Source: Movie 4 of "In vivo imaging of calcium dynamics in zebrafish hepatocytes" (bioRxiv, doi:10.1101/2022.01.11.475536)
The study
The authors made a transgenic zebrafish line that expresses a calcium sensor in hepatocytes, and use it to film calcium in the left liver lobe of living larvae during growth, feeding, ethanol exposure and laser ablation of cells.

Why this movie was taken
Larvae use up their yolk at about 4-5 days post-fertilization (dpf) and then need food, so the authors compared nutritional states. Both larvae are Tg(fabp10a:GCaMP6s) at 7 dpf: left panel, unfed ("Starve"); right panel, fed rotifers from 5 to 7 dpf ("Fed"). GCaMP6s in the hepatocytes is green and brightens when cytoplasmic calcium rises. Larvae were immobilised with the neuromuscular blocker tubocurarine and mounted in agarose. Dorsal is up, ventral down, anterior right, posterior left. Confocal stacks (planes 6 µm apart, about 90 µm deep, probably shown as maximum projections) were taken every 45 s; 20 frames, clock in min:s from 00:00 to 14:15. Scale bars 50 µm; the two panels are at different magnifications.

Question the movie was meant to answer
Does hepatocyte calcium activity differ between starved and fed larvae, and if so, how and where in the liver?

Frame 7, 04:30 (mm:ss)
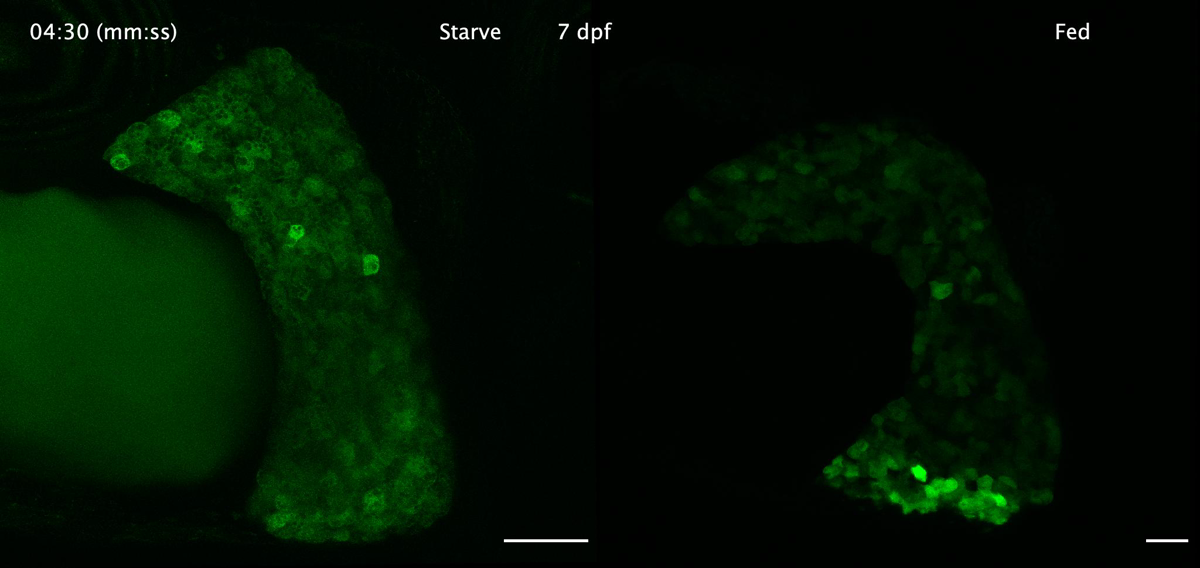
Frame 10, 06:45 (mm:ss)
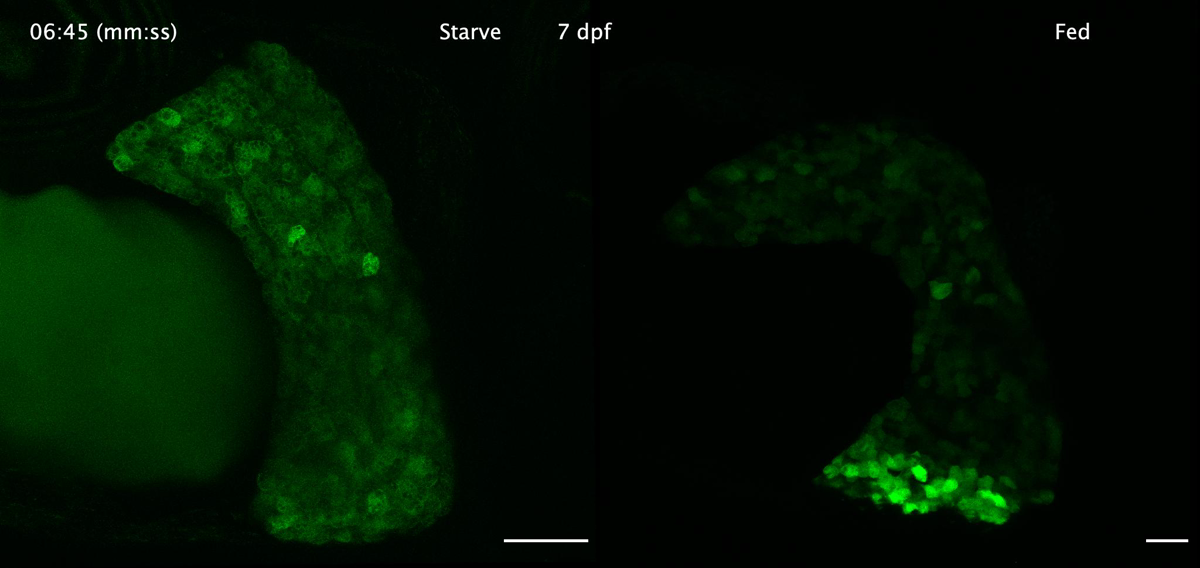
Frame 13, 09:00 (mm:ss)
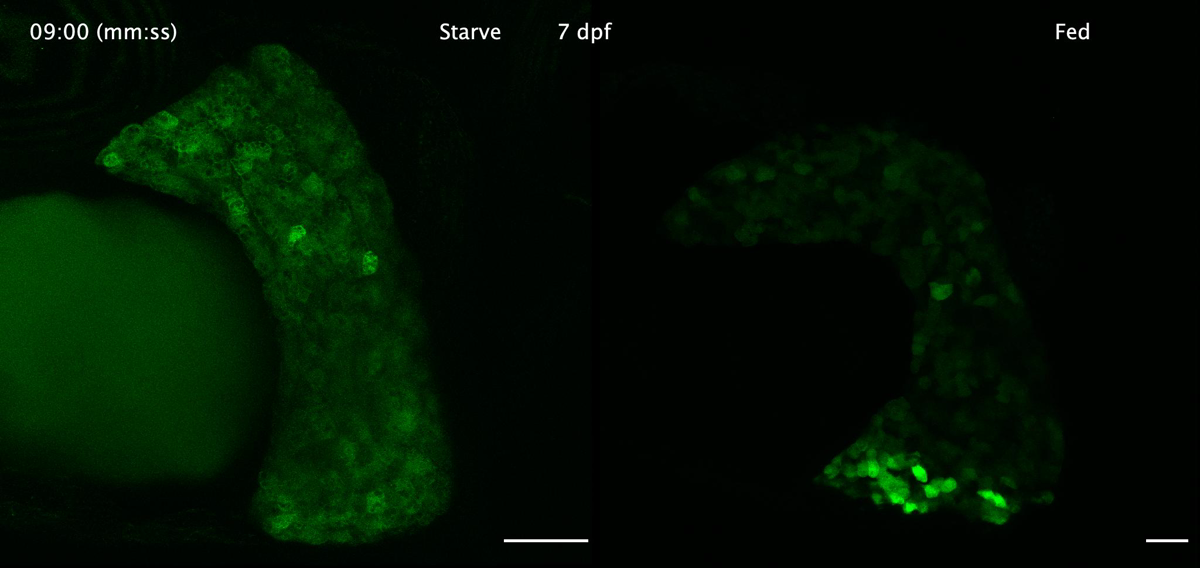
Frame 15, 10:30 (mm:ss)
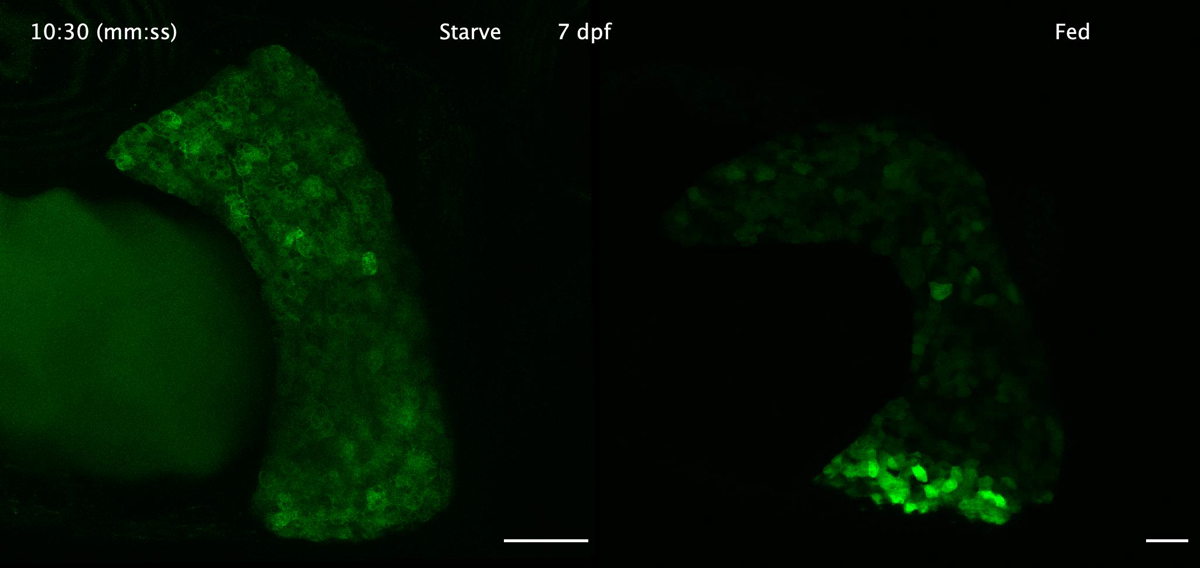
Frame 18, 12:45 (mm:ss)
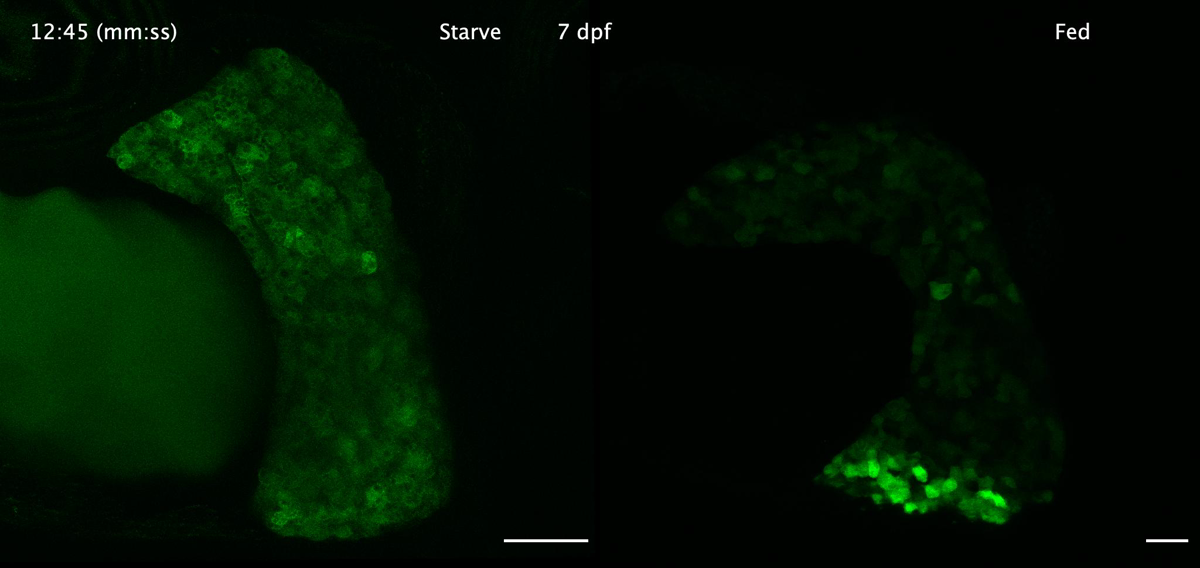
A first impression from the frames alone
Coordinated calcium activity stops at the same ventral border in both episodes. Seen: many neighbouring ventral hepatocytes brighten, dim and brighten again, while the adjoining mid-lobe stays dim in both episodes and the active area does not expand. The starved lobe recruits no group. Established: gap junctions and released ATP can relay hepatocyte calcium signals, so a fixed edge in continuous tissue needs an explanation. Inference: the ventral end may be a distinct domain set by blood inflow, local innervation, receptor level or coupling. This is a more specific idea than 'feeding raises calcium'. Caveats are one fed larva, and a mid-lobe that may be deeper or express less sensor.

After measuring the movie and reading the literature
Liver calcium pulses stop at a repeated edge
In one fed zebrafish larva, two successive calcium pulses stayed at the lower tip of the liver and within the same outer edge, and two younger larvae filmed without any feeding treatment also showed repeated pulses confined to one or both ends, but what sets the edge was not tested.

What sets the border cannot be tested here: there is no vessel, nerve or reference channel, no agonist, and only one filmed fed larva. What follows is what can be seen.

Hepatocytes are coupled and can pass calcium signals to neighbours (established; restated in PMC6180170), so a pulse that stops twice at one place is worth checking. In the fed larva the ventral end brightens at frames 7-11, dims by about a third, and partly brightens again at frames 15-17. Neither pulse recruits any of 189 mid-lobe blocks, against 87 and 62 of 107 ventral blocks. 99% of the second pulse lies inside the first. The upper edges agree within 0-4 pixels centrally, but the second pulse retreats 8-19 pixels in most flank columns. There is one shared outer limit, not one identical border. The first reader's "does not expand" also needs narrowing: the edge appears to advance about 40 um at onset and then holds.

Poor labelling or depth is unlikely to be the whole answer, because pixels of matched resting brightness respond inside and hardly outside in 6 of 6 brightness bins. Resting brightness is an imperfect stand-in for expression. The quiescent fed lobe also loses about half its signal, which could be bleaching or recovery from an earlier event.

Repeated end-restricted activity appears in 2 of 8 panels of the four other movies opened, both 5 dpf and not part of a feeding comparison. In Movie 2 both poles pulse in 3 of 3 pulses and reuse territory (Jaccard 0.67-0.76), with a silent mid-band in 2 of 3. In Movie 1 only the dorsal pole fires, and its border overlap depends on the threshold (0.42-0.74). Thus restriction to an end is not exclusive to fed larvae or to the ventral end.

Several measurements weaken the two-pole reading. Part of Movie 2's mid-lobe joined the first pulse. Over the whole film the mid-band correlates with the poles (0.70 and 0.53), and the poles' own synchrony is only best of 20 shifts.

The best account is a regional difference in excitability or stimulus delivery, about 55%. A shared input is inference. A refractory mid-lobe and a fading relay remain open.

The nearest known work is the source paper itself, which reports ventral restriction in 10 of 14 fed larvae and both tips in 2 of 14, plots both pulses and asks why. The finding is largely in print. Left over are the measured limit and, in one larva, the silent band between poles. The later journal version (cited) was not read.

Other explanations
1. Mid-lobe refractory or relaxing after an earlier event, about 20%. For: the quiescent fed lobe falls to about half with a sigmoid course (rms 0.10 against 0.20 for one exponential, but with one more parameter); the starved lobe falls 1-14% by band, under 10% in 3 of 5 bands. Against: dim and bright pixels fall almost alike (to 0.52 and 0.57), as bleaching would. Not separable: laser settings unknown.
2. Relayed wave that runs out of strength, about 15%. For: pulse 1 advances about 40 um and holds; weaker pulse 2 recruits a smaller subset. Against: Movie 2 poles fire together across a silent band in 2 of 3 pulses. A 3D path hidden by projection is not excluded.
3. Depth or low sensor expression, about 7%. For: no reference channel, and resting brightness mixes expression with calcium, so brightness matching is an imperfect control. Against: more than 20-fold difference in response at matched brightness.
4. Motion, focus or laser artefact, under 3%: drift at most 0.7 px (Movie 4) and 0.2 px (Movie 2); reference autofluorescence does not pulse.

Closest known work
Nearest: the source preprint, opened. Same larva, same ventral restriction, same two pulses. Left as new: the measured shared outer limit, the brightness-matched comparison, and in 1 larva the silent mid-band between poles.
PMC6180170, passages read: vasopressin waves in mouse liver lobules, zoned receptor and PLC expression, gap-junction exchange of IP3. Same: ordered hepatocyte excitability. Differs: lobular scale, applied agonist, mouse.
PMC8662697, passages read: model of innervation, hormone gradients and coupling. A mechanism candidate only.
PMC11696257, abstract only: feeding-related hormone drives gap-junction-independent calcium waves in fly fat. A lead, not a test.
PMC12144294, searched for a citation only.

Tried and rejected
Trend-corrected active area per frame: stays high between pulses because signal does not return to baseline, so it does not separate the pulses.
Whole-movie rise maps: moving edges give false positives in the starved, 6 dpf and tricaine panels, so the percentages were not used as activity.
Movie 1 borders: overlap Jaccard 0.74 between the first pulse (19.5% of lobe) and frames 14-15 (25.6%), but 0.42 with a stricter rise definition and 0.41 for the frame-1 mask, which includes pixels far down the lobe. The dorsal restriction is visible and the mid-lobe median is -0.004; a fixed border there is not shown.
Pole synchrony: shift test reaches only 1 in 20, and the mid-band also correlates.
Bleaching against calcium decay in the fed lobe: unresolved.
Two parts of a check failed and were redone in a check.

